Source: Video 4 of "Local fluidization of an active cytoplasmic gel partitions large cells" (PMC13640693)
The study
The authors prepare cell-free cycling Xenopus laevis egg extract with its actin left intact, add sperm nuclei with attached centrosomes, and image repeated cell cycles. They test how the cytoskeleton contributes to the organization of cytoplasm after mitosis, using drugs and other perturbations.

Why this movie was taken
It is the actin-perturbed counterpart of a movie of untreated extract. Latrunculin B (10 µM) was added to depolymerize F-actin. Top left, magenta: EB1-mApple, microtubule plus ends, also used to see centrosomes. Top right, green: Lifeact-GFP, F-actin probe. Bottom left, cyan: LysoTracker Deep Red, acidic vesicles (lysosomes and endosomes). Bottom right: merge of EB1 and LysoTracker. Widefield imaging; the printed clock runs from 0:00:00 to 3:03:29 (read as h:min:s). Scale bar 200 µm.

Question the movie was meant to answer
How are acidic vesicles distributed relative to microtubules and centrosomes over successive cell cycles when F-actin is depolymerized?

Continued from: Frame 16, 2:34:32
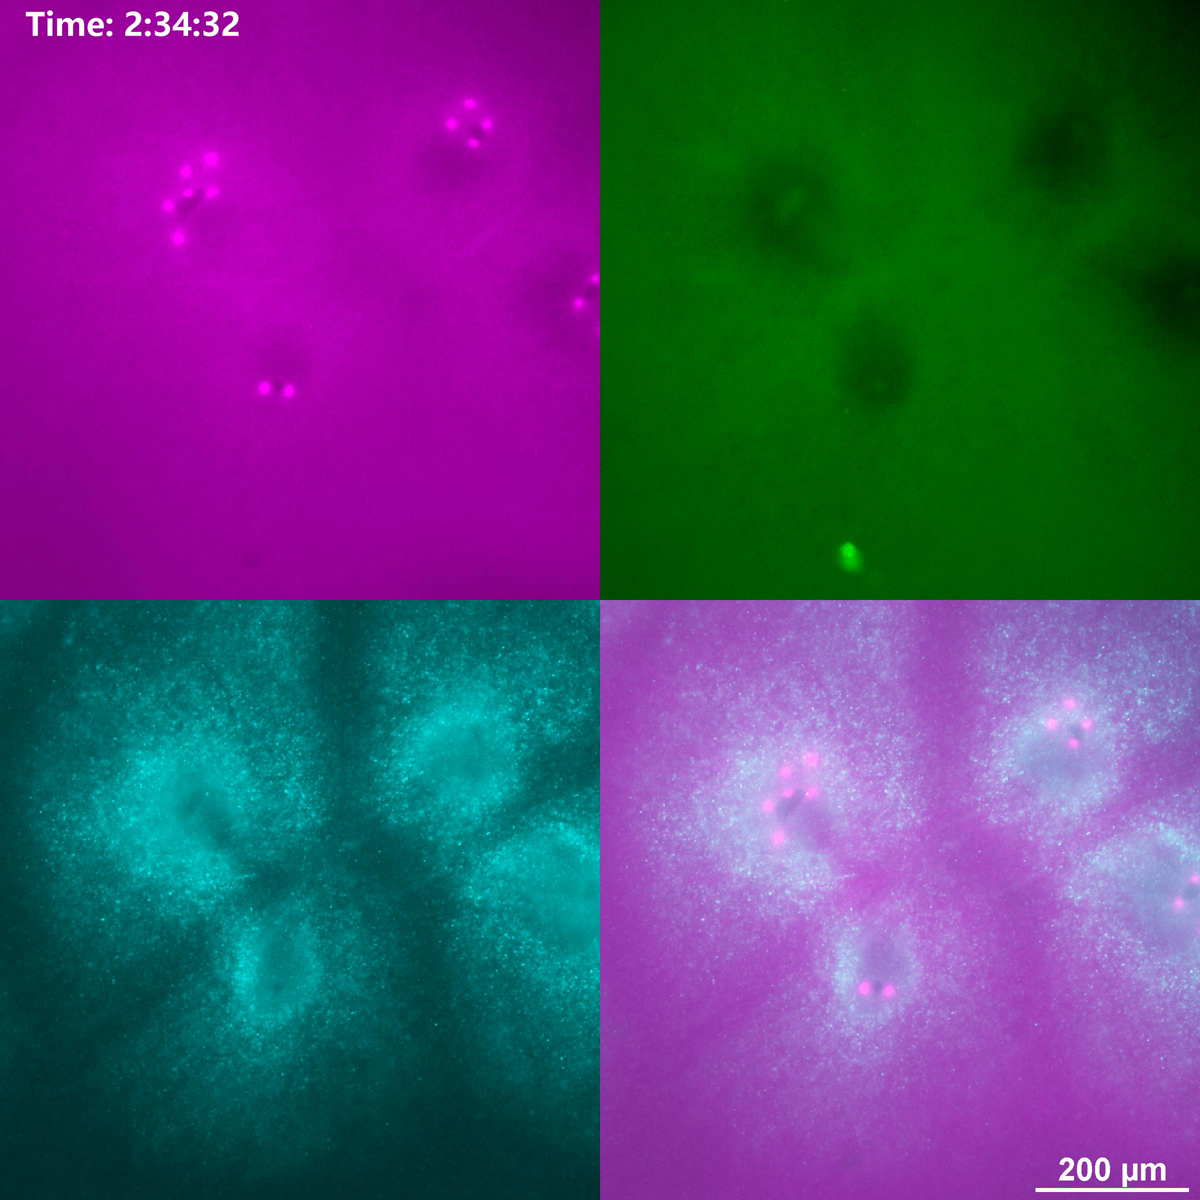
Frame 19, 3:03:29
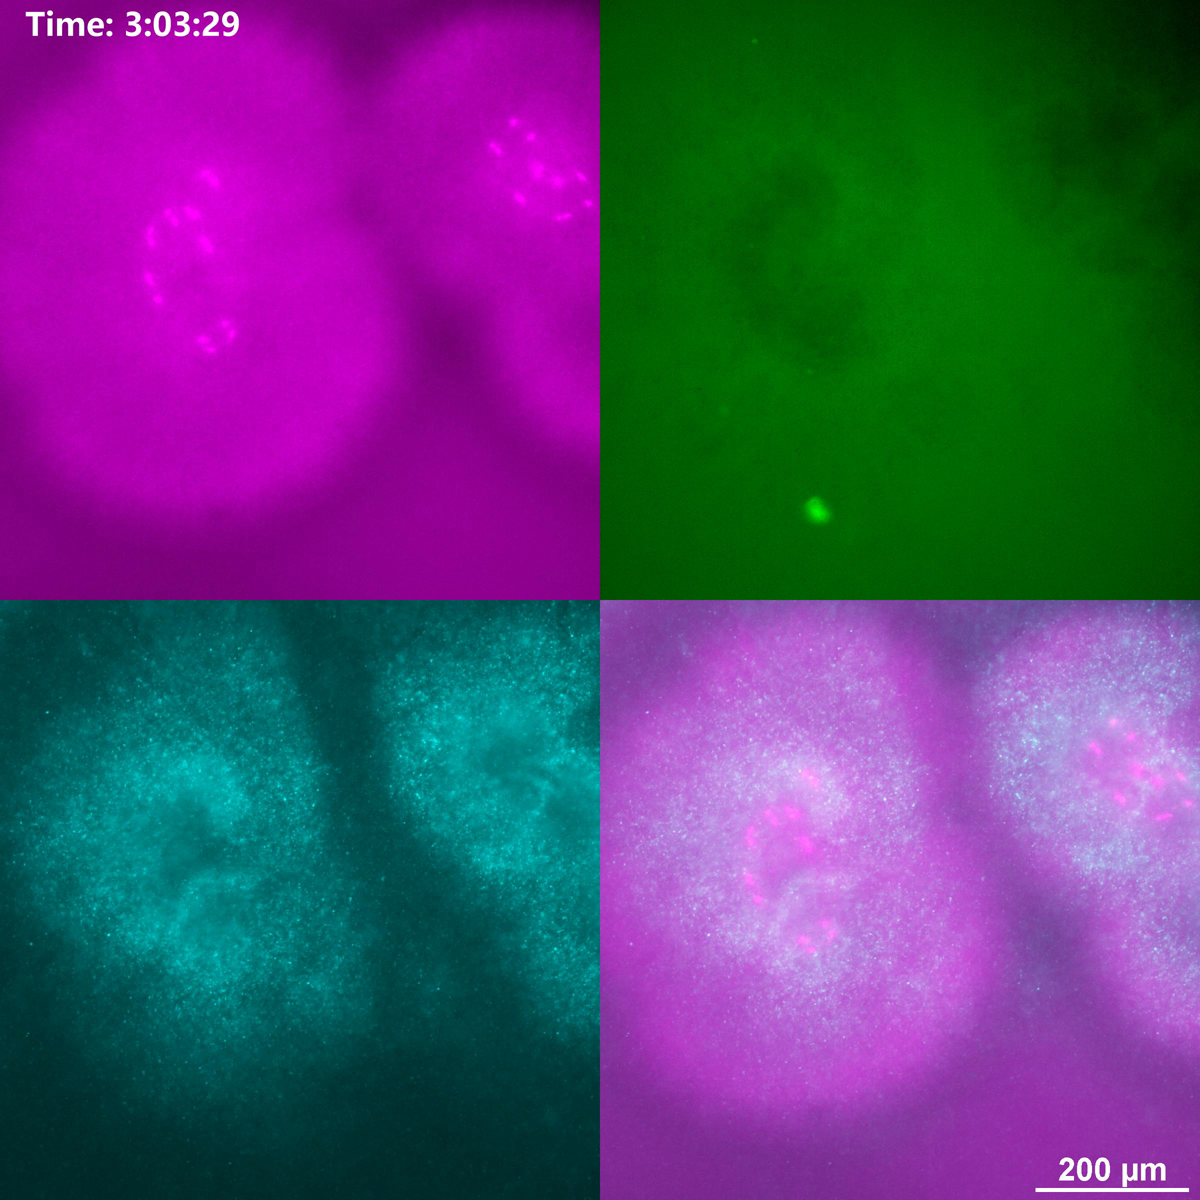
The four vesicle territories have collapsed into two. Another mitosis came and went, and it undid the partition within each array again. On the near side, the two-poled spindle was drawn from about 280 to 105 µm from its six-poled neighbour within ten minutes, doing most of the moving. Its lane filled with vesicles, and both left mitosis inside one shared EB1 front. The far array lagged: one of its nuclei was still in interphase while the near spindles had assembled. Ten minutes later its two four-pole groups had fused into one array with at least seven visible poles, while its neighbour's asters were already growing.

The near array now carries about eight paired foci, six grouped above two. Its eight poles have therefore duplicated and opened into pairs without being sorted into separate territories.

The lane between the two arrays narrowed but survived, and is widening as the EB1 fronts advance at roughly 15–18 µm/min. Vesicles sit well inside those fronts, consistent with inward dynein transport. With F-actin presumably lost, microtubules still gather vesicles each interphase, but close neighbours do not stay apart through mitosis. In an actin-intact companion movie of microtubules, neighbouring spindles in the field keep their places and stay bipolar through three mitoses by a similar clock time, which fits a restraining role for actin without proving it.

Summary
In this frog egg extract, microtubule asters gather acidic vesicles, probably by dynein, and clear the zones between them. At 0:00:00 one mitotic array sat in one vesicle mass. By 0:28:53 its poles had become two asters that divided the vesicles, and by 1:02:28 two rounded clouds lay about 540 µm apart across a wide vesicle-poor zone. During that mitosis the spindles ran toward each other, leaving vesicles strung out behind, and at 1:31:27 four centrosome pairs shared one aster front with vesicles bridging the old boundary. Interphase separated the asters again, but by 2:05:51 neighbouring spindles had run together into two multipolar arrays. Four vesicle territories re-formed by 2:34:32, holding six, two, four and probably four centrosomes. After another mitosis, at 3:03:29, only two territories remained, with about eight centrosome pairs in the near one. Interphase therefore builds the partition repeatedly, while mitosis often erases it. Attraction between neighbouring spindles in a softened cytoplasm may explain the loss; the force is not identified.

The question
The movie answers the question partly. With F-actin presumably depolymerized, acidic vesicles still concentrate around centrosomes and nuclei and leave vesicle-poor lanes between asters (1:02:28, 2:34:32). In other extracts, fragmenting F-actin frees these organelles to move inward and accumulate, whereas intact actin keeps them spread through the aster (PMC7759381). The match is loose around mitosis: spindles outran their clouds, one cloud still trailed by about 100 µm at 1:31:27, and vesicles sat well inside the aster fronts at 3:03:29. Across cycles, the clouds followed the centrosomes into shared territories (2:05:51, 3:03:29). Actin loss is supported by Lifeact brightening at the first midplane, where an actin-intact companion movie shows it falling. First-cycle centrosome separation was similar there (about 370 µm at 28 min, against 345 here), so the clearest difference is in mitosis: in another actin-intact movie, neighbouring spindles stayed apart and bipolar. These are single fields. Cycling extract made with cytochalasin B keeps its compartments despite some invasions (PMC12979205), so actin loss alone may not suffice. Vesicle dimming across the field prevents reliable comparison of amounts.

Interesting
1. Centrosomes kept duplicating although spindles had merged (2:34:32, 3:03:29). The duplication cycle apparently continues without correct pole segregation, and chromosomes may be missegregated. Pole counts are fairly secure; DNA content is unknown. Label DNA and centrioles, and track each pole.

2. The near territory led its neighbour into mitosis at 1:02:28 and both into and out of the last mitosis (2:44:03 to 2:53:48). A travelling Cdk1 wave or different local nuclear content could explain this. The lag is clear, its cause is not. Image a Cdk1 sensor while varying nuclear spacing.

3. Centrosomes lead their vesicles in both directions: outward in interphase, by about 20–40 µm (2:34:32), and inward in mitosis, by about 90–150 µm in the near territory before 1:31:27 and at 2:05:51. At 2:05:51 each array lay near the midpoint of the pair that formed it. Forces therefore seem to act on microtubule arrays, with vesicles dragged behind; that the neighbours pull on each other is a guess. Track vesicles and centrosomes together at shorter intervals, add tracer beads to measure flow, and inhibit dynein or block its vesicle adaptors.

